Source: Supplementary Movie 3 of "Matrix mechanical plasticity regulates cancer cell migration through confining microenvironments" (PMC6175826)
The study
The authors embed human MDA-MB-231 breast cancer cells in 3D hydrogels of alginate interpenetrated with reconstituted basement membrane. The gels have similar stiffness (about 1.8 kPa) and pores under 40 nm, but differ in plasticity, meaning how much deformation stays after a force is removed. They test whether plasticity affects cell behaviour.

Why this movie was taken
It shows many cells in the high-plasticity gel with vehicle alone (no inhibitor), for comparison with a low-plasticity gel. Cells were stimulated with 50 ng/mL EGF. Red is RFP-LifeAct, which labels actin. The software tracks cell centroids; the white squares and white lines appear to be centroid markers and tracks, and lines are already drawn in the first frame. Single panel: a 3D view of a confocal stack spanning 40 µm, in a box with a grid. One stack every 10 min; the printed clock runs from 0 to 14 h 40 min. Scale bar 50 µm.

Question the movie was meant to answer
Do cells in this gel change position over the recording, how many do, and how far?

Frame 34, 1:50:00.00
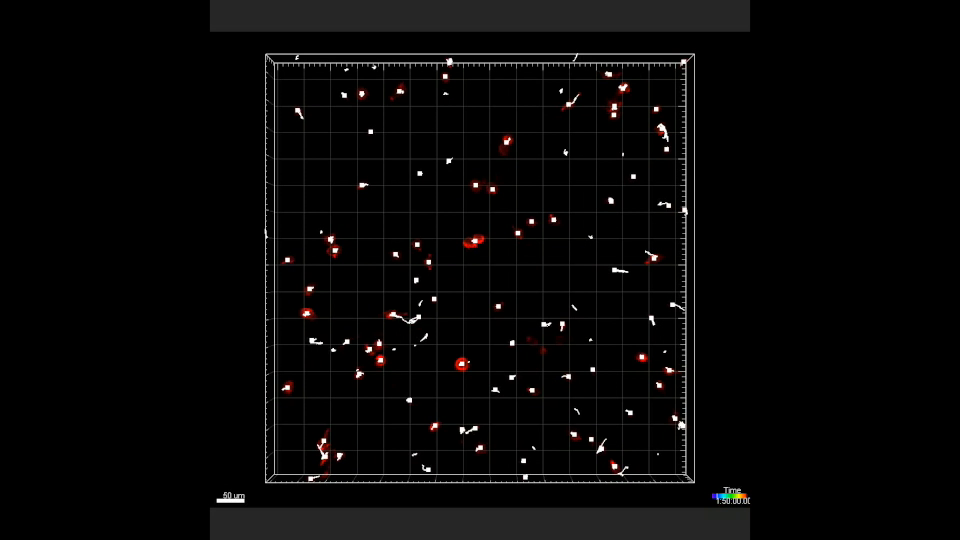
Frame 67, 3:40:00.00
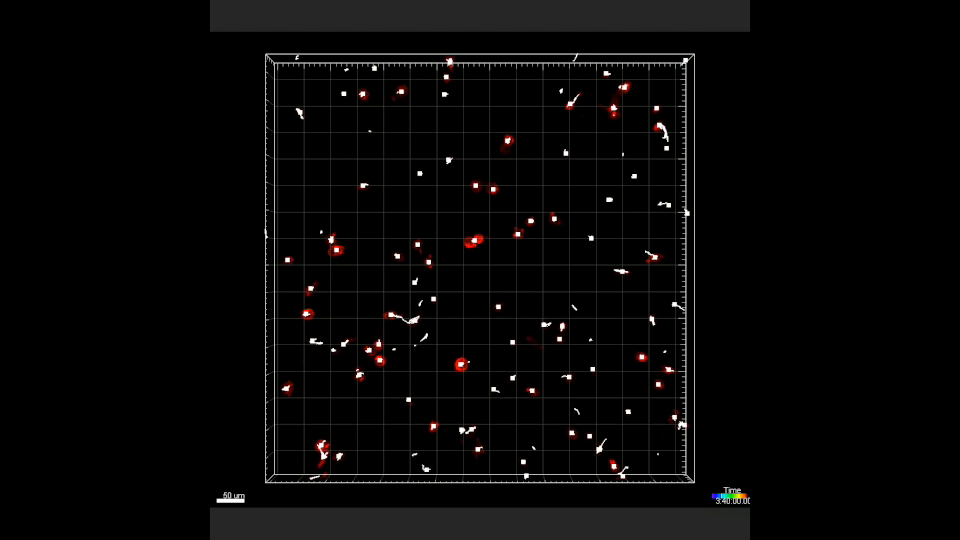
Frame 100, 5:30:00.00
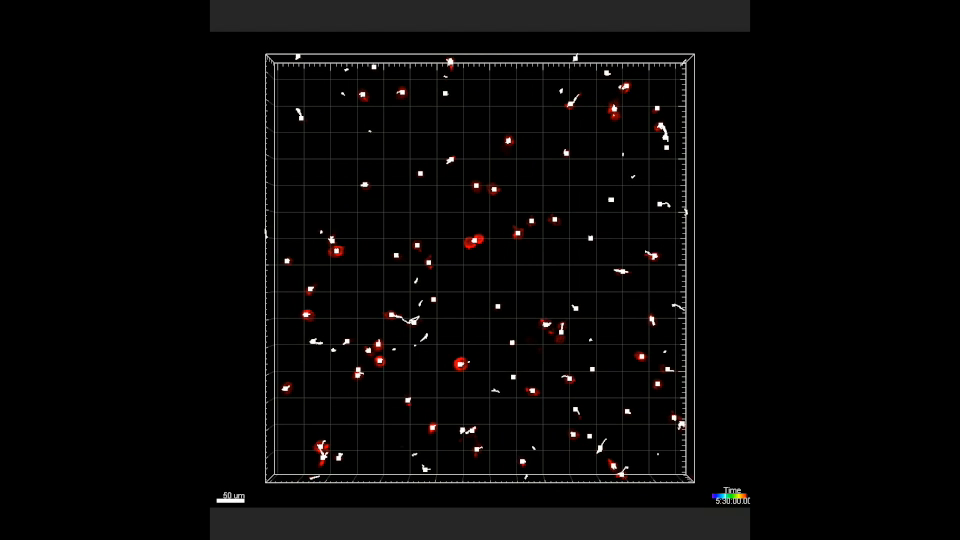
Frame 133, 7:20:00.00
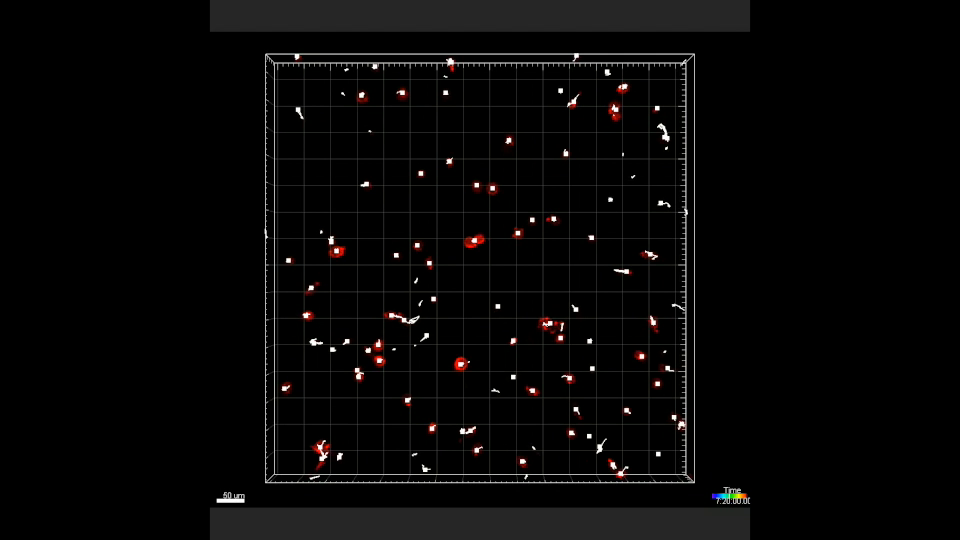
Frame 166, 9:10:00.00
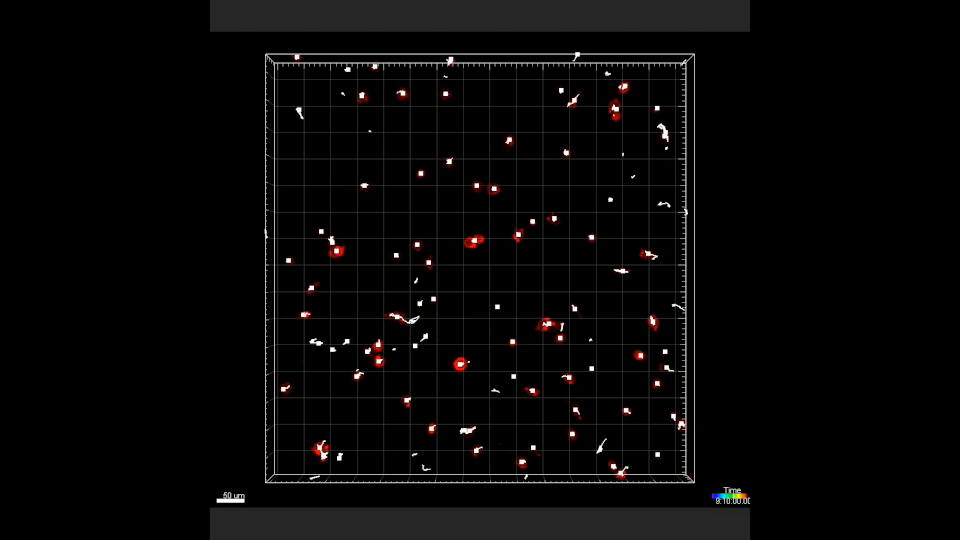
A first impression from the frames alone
Some cells shuttle back and forth along the same line instead of exploring new gel. Seen: the right-hand object starts near one end of its short straight line, reaches the other end by about 6-7 h, then returns most of the way. The upper-left object doubles back to its starting end, and the left-centre object retreats about 9 µm before advancing about 17 µm. Return paths lie on the outgoing line. Inference: in a plastic gel the opened channel may stay the easiest route, giving the matrix a memory that turns movement nearly one-dimensional. Net displacement would then undercount motility. Alternatives are an elongated cell whose centroid slides as its ends extend and retract, or a fixed adhesion pulling it back.

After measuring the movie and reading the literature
One shuttling track is a half-crossed, withdrawing cell
In the one back-and-forth track that could be seen close up, a cancer cell in a deformable gel pushed about half of its actin signal out of one side and drew it back, so the track reflects a partial shift and shape change and not a full round trip.

The two tests that path memory needs, nuclear movement and an empty channel behind the cell, cannot be run here: neither nucleus nor matrix is labelled in these fields. What can be tested is whether the markers go out and back, and what the cell does meanwhile.

Two of the three named objects go out and back. The right-hand marker covers 19.3 µm and ends 7.2 µm from its start; the upper-left covers 18.9 µm and ends 1.1 µm away. The left-centre path is an open loop, and its marker later merges with a neighbour's. Across the high-plasticity movie 6 of 25 large tracks end near their start; in the low-plasticity movie 0 of 3 do. That shows fewer large excursions in the low-plasticity movie, but cannot show that returning depends on plasticity. Lateral spread is below one display pixel, so exact retracing is not measurable.

Only the right-hand cell can be resolved, because Movie 1 is a close-up of it: its neighbour's track matches, and its actin centroid follows the Movie 3 marker with r = 0.97 after 2.5 h. In this one cell a rightward extension swells into a second lobe. At 6.3-7.3 h about half of the actin signal lies beyond the neck; at 8.0 h none does. Both lobes remain visible meanwhile. The front advances about 16 µm and the rear about 11 µm, and the rearmost strip is vacated at 7.0-7.3 h. So the body is not fixed: this is a partial, aborted transit with shape change, neither a full round trip nor a protrusion alone. Extensions on the same side recur at about 9 h and 14.7 h, but tip height varies by about 14 µm, which does not favour one narrow route. Why the side repeats is untested.

The upper-left cell is unresolved; its dim red signal does leave the start and appear at the far end, so whole-cell shuttling remains possible there. Two cells viewed in Movie 12 show similar centroid excursions on bodies that largely stay, one with a probable merge.

The source paper already reports oscillatory protrusions, protrusion-retraction cycles with length traces, and lasting channels. These make memory plausible without showing it here. Oscillation over visited ground is known on adhesive lines. What remains is one half-crossed cell that withdraws, and a caution: its centroid range exceeds 14 µm without a complete transit. The paper's criterion is drawn start to end, and this cell's net of 7.2 µm would fall below it.

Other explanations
1) Whole-cell shuttling in a self-made channel. For: lasting channels and cavities in fluorescent HP gel (Fig. 4g-i); repeat extension on the same side; upper-left red leaves the start and appears at the far end. Against: two lobes remain in the right-hand cell; extension tip height varies from y=346 to y=308, about 14 µm, over time, which does not favour one narrow fixed route; left-centre path is an open loop. About 15% for the right-hand cell; about 50% for the upper-left, unresolved.
2) Body stationary, only a protrusion moves. For: round body before and after. Against: rear edge advances about 11 µm. It grades into the best explanation.
3) Segmentation noise or merging. For: marker absent at first and signal faint before 2.5 h; merge in the left-centre pair; negative step autocorrelation in both gels. Against for the main right-hand excursion: r = 0.97 with shape. About 5% there; likely for left-centre after 8.7 h.
4) Fixed-adhesion recoil. For: actin collapses to a bright knot at the neck on withdrawal. No adhesion marker; compatible with the best explanation.
5) Drift. Neighbours do not share the motion. <2%.

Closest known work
Nearest is the source, PMC6175826 (opened): same cells and gel, protrusion-retraction cycles and lasting channels. Left as new: one cell that shifts about half of its actin signal and withdraws, and how that appears in its centroid track. PMC8257581 (opened): MDCK cells on adhesive 1D lines oscillate over visited ground because of a deposited footprint; same path-memory idea, but 2D and with the footprint tested, which is not done here. PMC6627020 and PMC11338266 (not opened; openings): confined 3D migration with nuclear deformation.

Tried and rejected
Lateral-spread test of retracing: below pixel size, uninformative. Step autocorrelation: medians -0.30 (HP) and -0.36 (LP), consistent with jitter and not discriminating. HP versus LP return fraction: 6 of 25 versus 0 of 3, too few. 'Body stays fixed' reading: not upheld, rear edge moves about 11 µm. Thickest-point body estimate flips between lobes. 'Same narrow route' reading: tip height varies by about 14 µm. The actin fraction depends on my threshold, inpainting under the track line and the chosen cut at x=192. Scale differs by about 20% between Movies 1 and 3.

